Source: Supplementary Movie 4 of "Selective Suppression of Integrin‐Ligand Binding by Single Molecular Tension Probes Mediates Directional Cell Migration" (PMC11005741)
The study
The authors anchor molecular tension probes to fibronectin-coated glass and plate mouse embryonic fibroblasts on it. Each probe carries an RGDfK peptide that binds integrin αvβ3 and breaks above a set force: 12 or 56 pN (double-stranded DNA probes) or 198 pN (PEG probe held by biotin-neutravidin). They ask how this force limit affects cell adhesion, signalling and movement.

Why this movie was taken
To follow where live cells pull hard enough to break the probes. Columns, left to right: 12, 56 and 198 pN surfaces. Top row: Cy5 on the probes, shown in orange; Cy5 is lost where a probe breaks, so local loss of signal reports rupture. Bottom row: DIC view of the cells. No drug treatment is mentioned. The printed clock runs from 0 to 180 min; the legend says images every 10 min for 6 h, while the related figure says every 5 min, so the interval is uncertain. Scale bars 40 µm.

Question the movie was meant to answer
Does the Cy5 signal change beneath the cells over time, where, and does this differ between the three probes?

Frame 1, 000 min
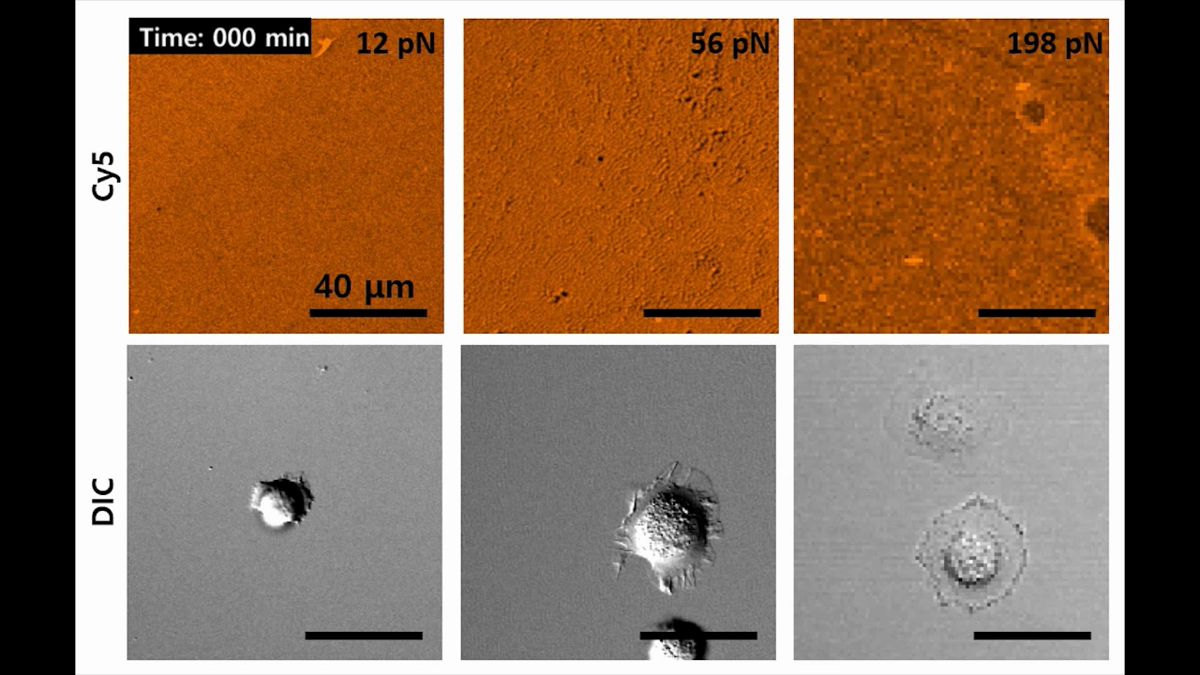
Mouse embryonic fibroblasts are settling on glass that offers two kinds of integrin ligand: fibronectin, and RGDfK probes that bind αvβ3. In fibroblasts generally, ligand-bound integrins recruit talin and vinculin, which couple them to actin. Retrograde actin flow and myosin II then pull on the bond, and the resistance helps adhesions grow and signal. Here each probe caps that resistance at 12, 56 or 198 pN. A bond loaded past the cap breaks its probe and the Cy5 is lost, leaving a lasting record of where the cell pulled. Fibronectin can still hold the cell after its probes break, so lost Cy5 need not mean detachment.

The cells are at an early stage of spreading. The 12 pN cell is still compact, with a small ruffled edge; the larger 56 pN cell extends a spiky fringe around a domed body, beside a rounder neighbour; and both 198 pN cells already have a thin lamella around the nucleus-containing centre. With so few cells, these differences may simply reflect when each one landed.

No cell has yet left a clear rupture footprint. Cy5 is nearly even at 12 pN, and most dark specks at 56 pN and both dark patches at 198 pN lie away from the cells, so they are probably coating gaps or earlier losses.

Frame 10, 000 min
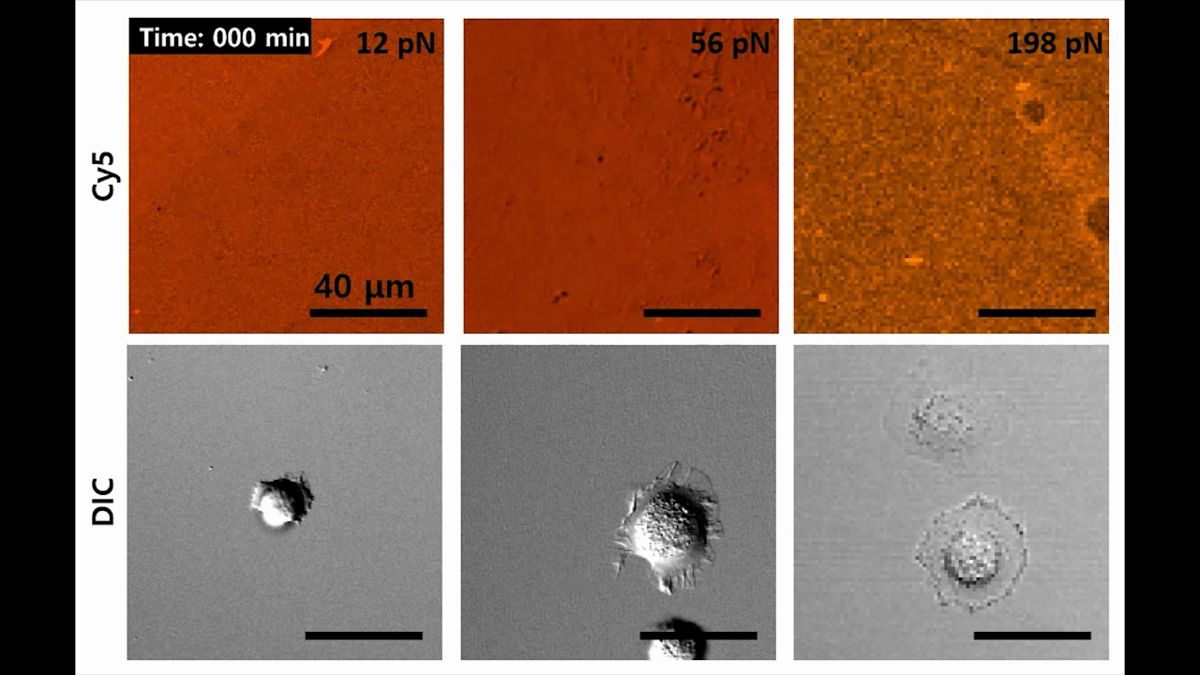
The fibroblasts have not visibly changed: the clock still reads 0 min, and every cell keeps the same outline, including the 56 pN cell's spiky fringe and the thin lamellae at 198 pN. No new probe rupture can be read from this interval. The Cy5 signal shifts across the whole 12 and 56 pN fields at once, including glass that no cell touches, so this is a display or encoding change. Integrin-driven rupture should instead be confined to places where a cell has gripped the surface.

The dark specks at 56 pN and the two dark patches at 198 pN also stay where they were, which fits their being pre-existing gaps or earlier losses. Any pulling at these young adhesions has therefore not yet left a detectable footprint, and later Cy5 loss should be judged against nearby cell-free surface within the same field.

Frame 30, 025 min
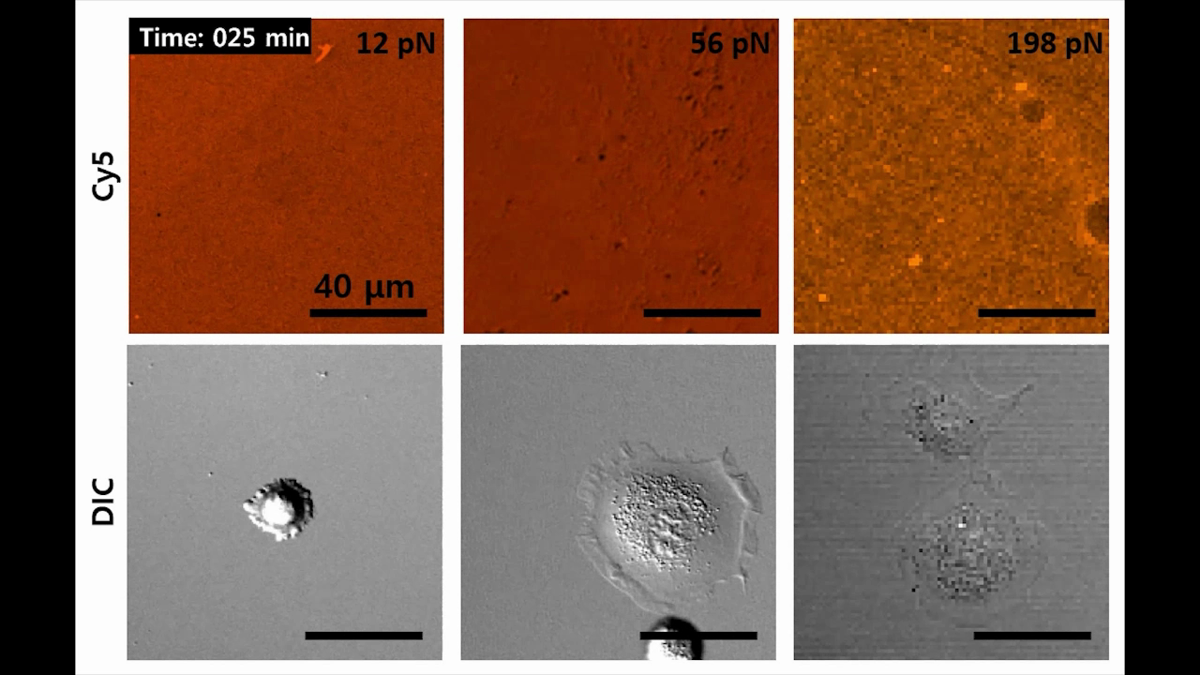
The 56 pN fibroblast spreads fastest. Its spiky fringe gives way to a continuous lamella with folded, ruffling edges by 10 min, then the domed body flattens as the lamella widens. This probably reflects Arp2/3-driven actin assembly anchored by new integrin adhesions. At 198 pN, the lower cell loses its domed centre between 10 and 15 min, while its neighbour extends a process by 25 min. The 12 pN cell stays compact with a ruffled or blebbing rim, perhaps because its probes fail before adhesions mature, though late landing could also explain it.

The first plausible ruptures appear at 56 pN, where a few new Cy5-poor specks lie near the cell's advancing margin, suggesting force concentrated in small adhesions. Some earlier specks also overlapped its fringe, so they may not all be coating gaps. A faint dimming beneath the 12 pN cell is too weak to call. The 198 pN probes show no new loss despite spreading.

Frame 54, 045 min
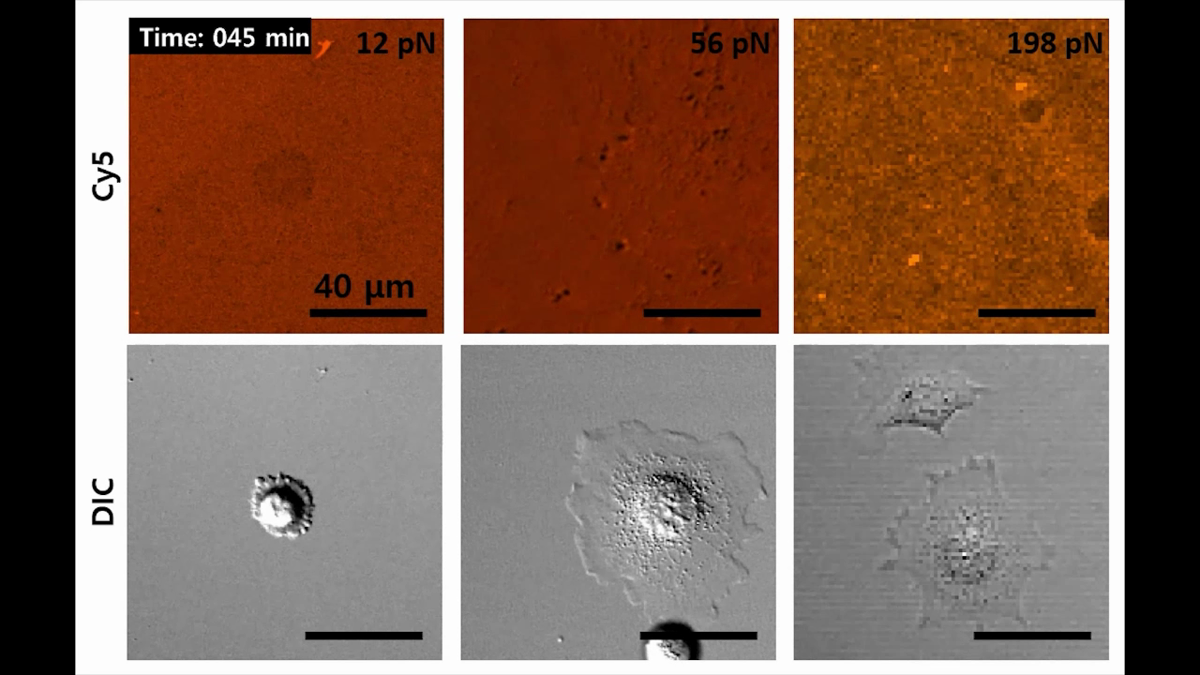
The 12 pN fibroblast is now probably breaking probes across its whole contact area. The earlier doubtful dimming has built up since 30 min into a Cy5-poor disc that matches the cell's outline. Even the modest pull of young integrin adhesions could exceed this limit, removing anchors before adhesions can grow. That would fit a cell that stays compact with a restless ruffled or blebbing rim, though it is still attached, perhaps through fibronectin. An optical effect beneath the cell is not excluded until it moves away.

The 56 pN cell keeps extending a broad, lobed lamella. Cy5-poor specks just inside one margin become more distinct, so rupture here is probably limited to a few heavily loaded adhesions.

At 198 pN, the upper cell draws into an angular shape, and the lower one gains points joined by concave edges by 45 min. This suggests myosin II tension between firm anchors, yet no Cy5 loss appears beneath either cell.

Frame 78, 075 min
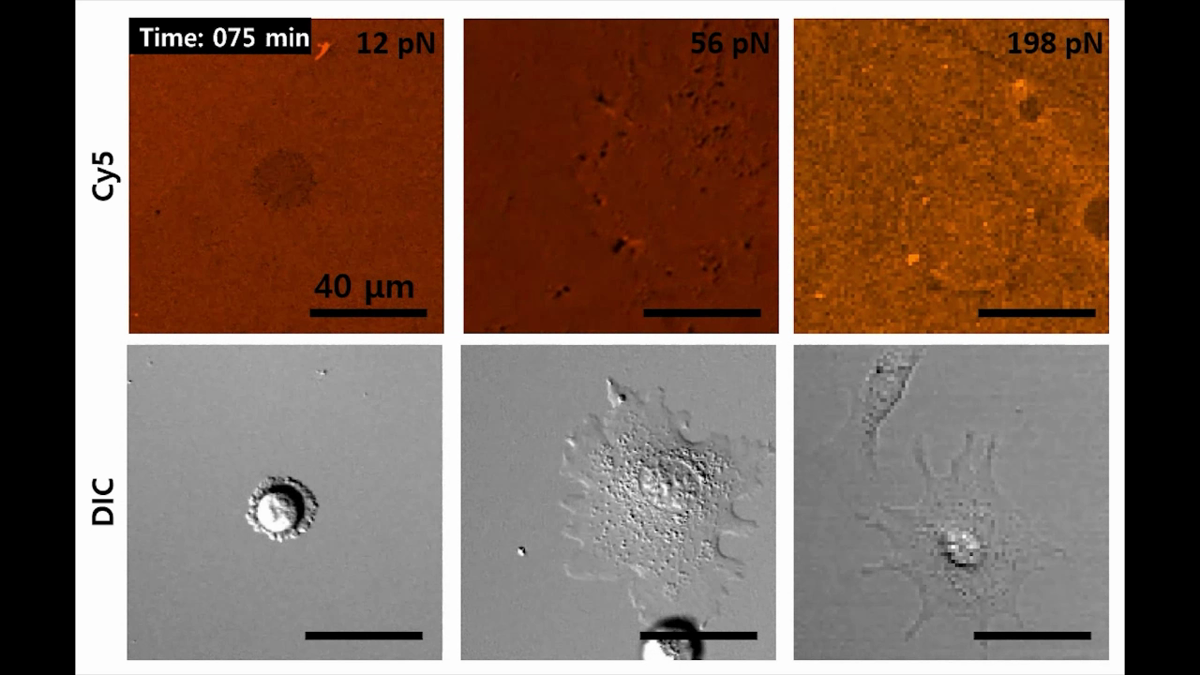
The 198 pN fibroblasts pass from spreading to strongly tensed shapes, and the lower one starts to break or dislodge probes. Its edge draws in between anchored tips, leaving a star of thin arms, while the body gathers around a more compact centre from about 60 min. Actomyosin contraction probably pulls in the unanchored edge while firm adhesions hold the tips. By 70-75 min a small spot at the base of one lower arm has lost about a fifth of its Cy5, with a brighter arc on the side facing the cell body; this is the first local loss here that stands out from noise. The upper cell narrows into a spindle with a trailing tail and moves off. The ground it vacates keeps its Cy5, good evidence that few probes broke there.

The 56 pN cell becomes contractile too: its smooth lamella turns scalloped from about 60 min, and a sharp point forms by 75 min. New Cy5-poor marks, some streak-like, appear just inside the margin, as expected if force concentrates in peripheral adhesions. Bright Cy5 already borders some of them toward the cell centre.

The 12 pN cell stays compact with a restless rim. Its Cy5-poor disc darkens from about 9% to 16% below the surrounding glass without widening, strengthening the case for rupture across the whole contact.

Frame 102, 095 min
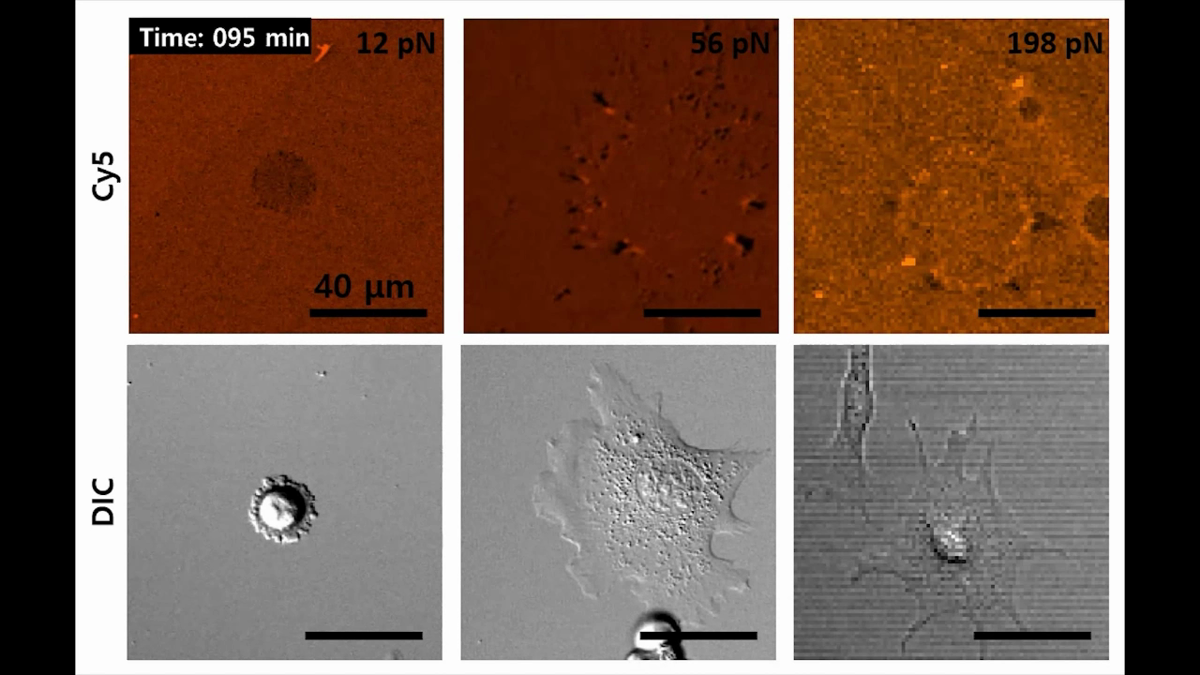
The 198 pN fibroblast is breaking or dislodging probes at several of its most tensed anchors. The patch by one side arm deepens from about 75 min to roughly 40% loss by 95 min, and weaker ones lie near lower and upper arms. They probably mark myosin-loaded focal adhesions, although cells can also pull fibronectin, with its probes, off the glass. The upper cell stays a narrow spindle over ground without a clear trail, and a faint process begins to spread from its tail.

The 56 pN cell becomes lopsided: a broad lamella advances on one flank while the opposite edge draws into concave arcs between points. Its Cy5-poor marks deepen at those points and also lie behind the new lamella, as expected where older adhesions bear load while actin assembly pushes ahead. Bright Cy5 flanks many marks on the side facing the cell centre, suggesting probe material dragged inward by actin flow. Its round neighbour elongates at 80 min and pinches into two joined, bulging bodies by 85-90 min. This is probably cell division, although the field edge hides part of it and no chromosome marker confirms it.

The 12 pN cell keeps its compact shape, but rupture continues: its disc reaches about 22% loss, and a few darker spots begin to stud its rim, perhaps small peripheral adhesions pulling harder.

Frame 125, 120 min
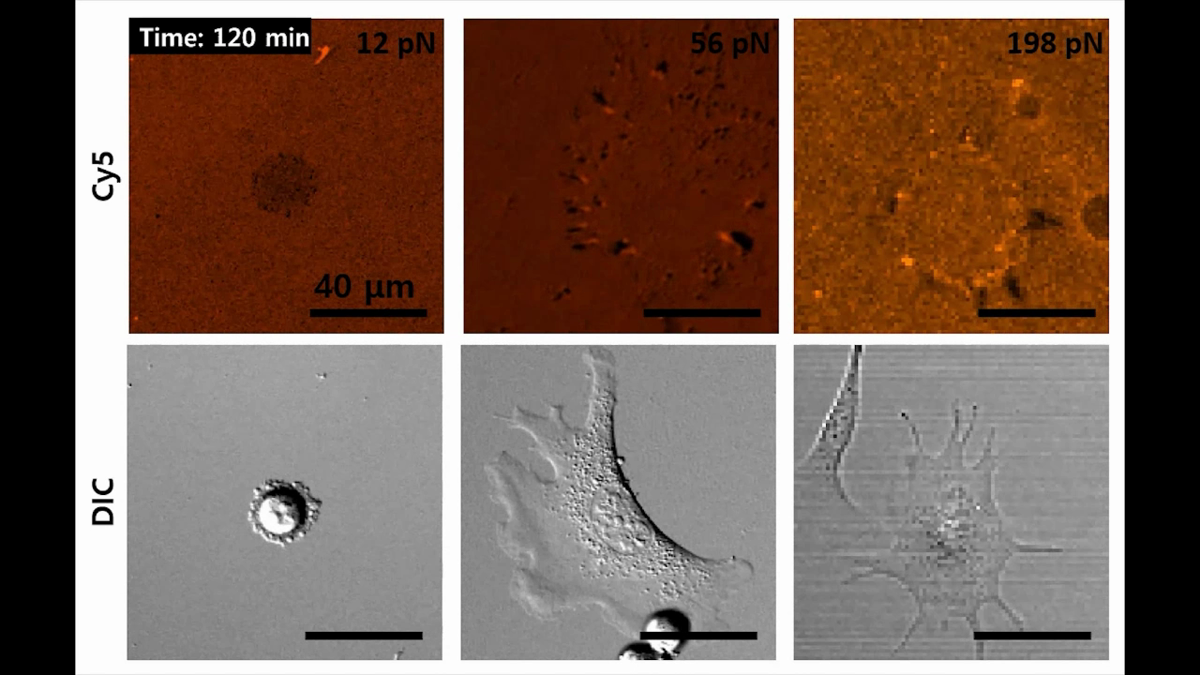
The 56 pN fibroblast completes polarisation by letting go of its rear. The points between its concave arcs release by about 110 min, and that flank snaps into one smooth arc, probably under contractile actin-myosin cables. A broad lamella meanwhile advances on the opposite side. A Cy5-poor mark where a rear point had gripped remains on the now cell-free glass, so this is lasting probe loss, not optical shadow. The mark at the still-attached rear tip is large and deep, and another deepens beside the upper rear flank as that edge lets go. The newest front leaves no clear marks, as expected if traction breaks probes mainly at older, loaded adhesions.

At 198 pN, Cy5-poor patches sharpen at the arms and new ones appear by a second side arm and below the upper arms by about 105 min. Bright Cy5 rings the cell body just inside them, supporting inward dragging of probe material, though intact probes could be torn off with their anchorage. The cell's centre flattens. Its neighbour spreads a new process from its tail back into the field.

The 12 pN cell shows no polarity despite a restless rim, but its disc deepens to about 30% loss and darker spots now stand out around its edge. Even this compact cell therefore seems to pull hardest at its periphery in places.

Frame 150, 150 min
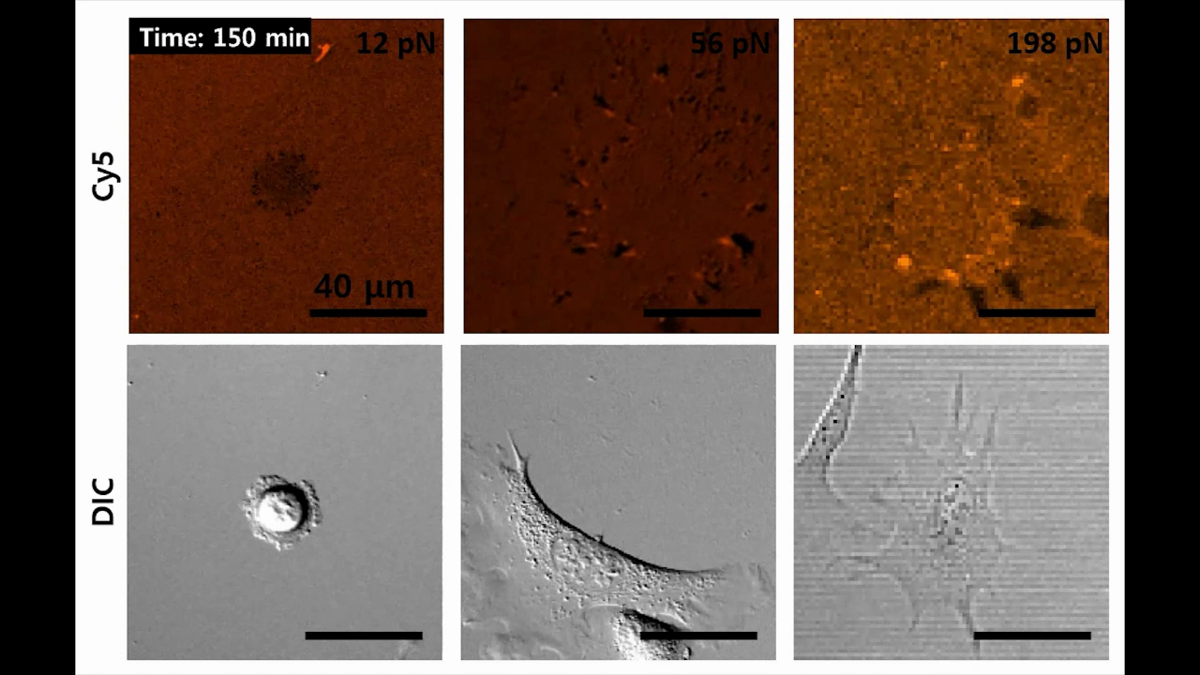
The 56 pN fibroblast turns its polarity into migration by giving up another rear anchor. Its long rear arm thins by 130-135 min, pulls in by 140 min, and the body then shifts toward its broad lamella, leaving a smooth concave rear between two remaining tips. Myosin II tension has probably overcome the arm's adhesions. As the arm gives way, two new Cy5-poor marks appear at 140-145 min beneath the neighbouring tips, one with a bright inner flank, so the load probably passes to the next anchors. These and older marks persist on vacated glass, a discrete rupture trail. Fresh marks near the lower margin could belong to this cell or to its once-round neighbour, now flattening there.

At 198 pN, one side arm fades from view by 150 min while its Cy5-poor patch remains, supporting lasting probe loss over optical shadow. Losses along the lower margin broaden from about 135 min, beside bright Cy5, still consistent with rupture or dragged-off coating. The neighbour spreads a thin lamella toward this cell.

The 12 pN cell stays unpolarised, and its lobed rim may have widened slightly. Its disc does not widen but deepens to nearly 40% loss with a spotted edge, so probes keep failing under the existing contact.

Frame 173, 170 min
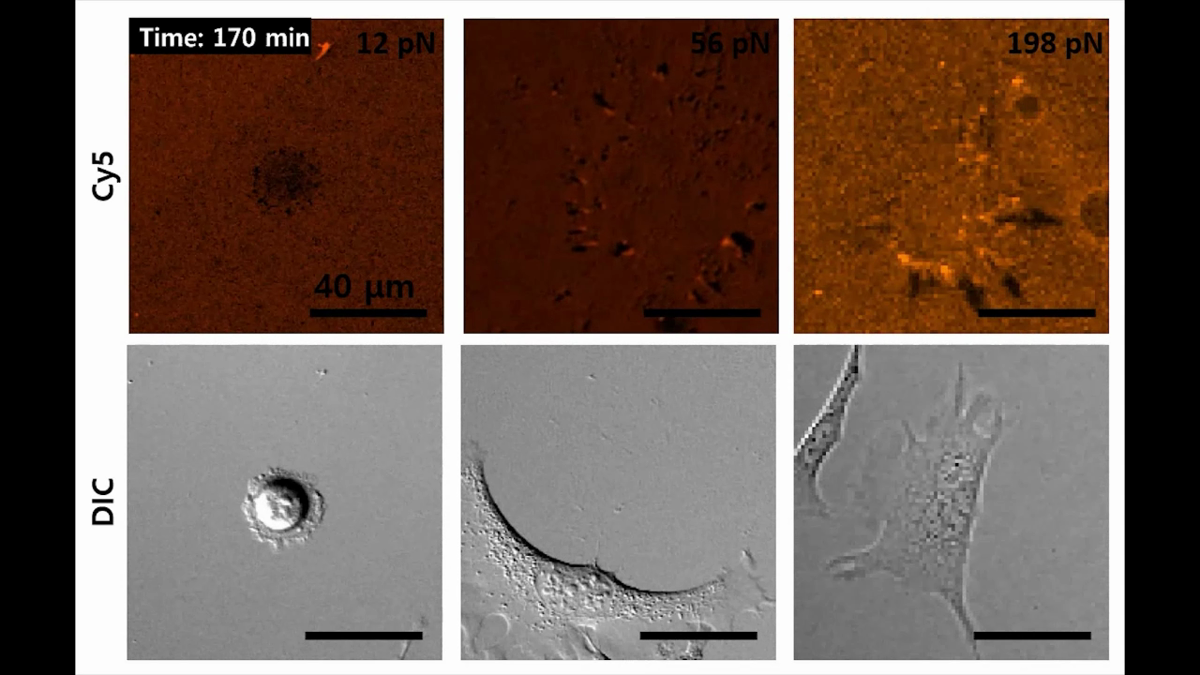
The 56 pN fibroblast keeps migrating by releasing its rear. Its remaining upper tip draws in by about 160 min, and the body follows the lamella away. From about 160 min a small bulge divides the smooth rear edge into two arcs where the nucleus lies against it, so the nucleus probably shapes this bend; a thin fibre trailing nearby shows the rear is not wholly free. In migrating fibroblasts generally, actin flow moves the nucleus away from the leading edge [PMC8043254]. The Cy5-poor marks stay fixed as the cell leaves, so they record past pulling, and the smooth edge between rear tips leaves few new ones. Its neighbour continues to flatten.

The 198 pN cell becomes more contracted and elongated, with one long flank straightening between an upper tip and its tail. Cy5-poor patches broaden beside the tail while bright Cy5 builds on their inward side, again suggesting inward dragging. The earlier losses near the upper arms persist, and fainter streaks appear beneath the lower side arm. The large side patch persists on cell-free glass.

The 12 pN cell remains unpolarised but is no longer quite so compact: its rim spreads past the edge of the disc. The disc deepens to about half loss without widening, so the new rim has not yet broken many probes.

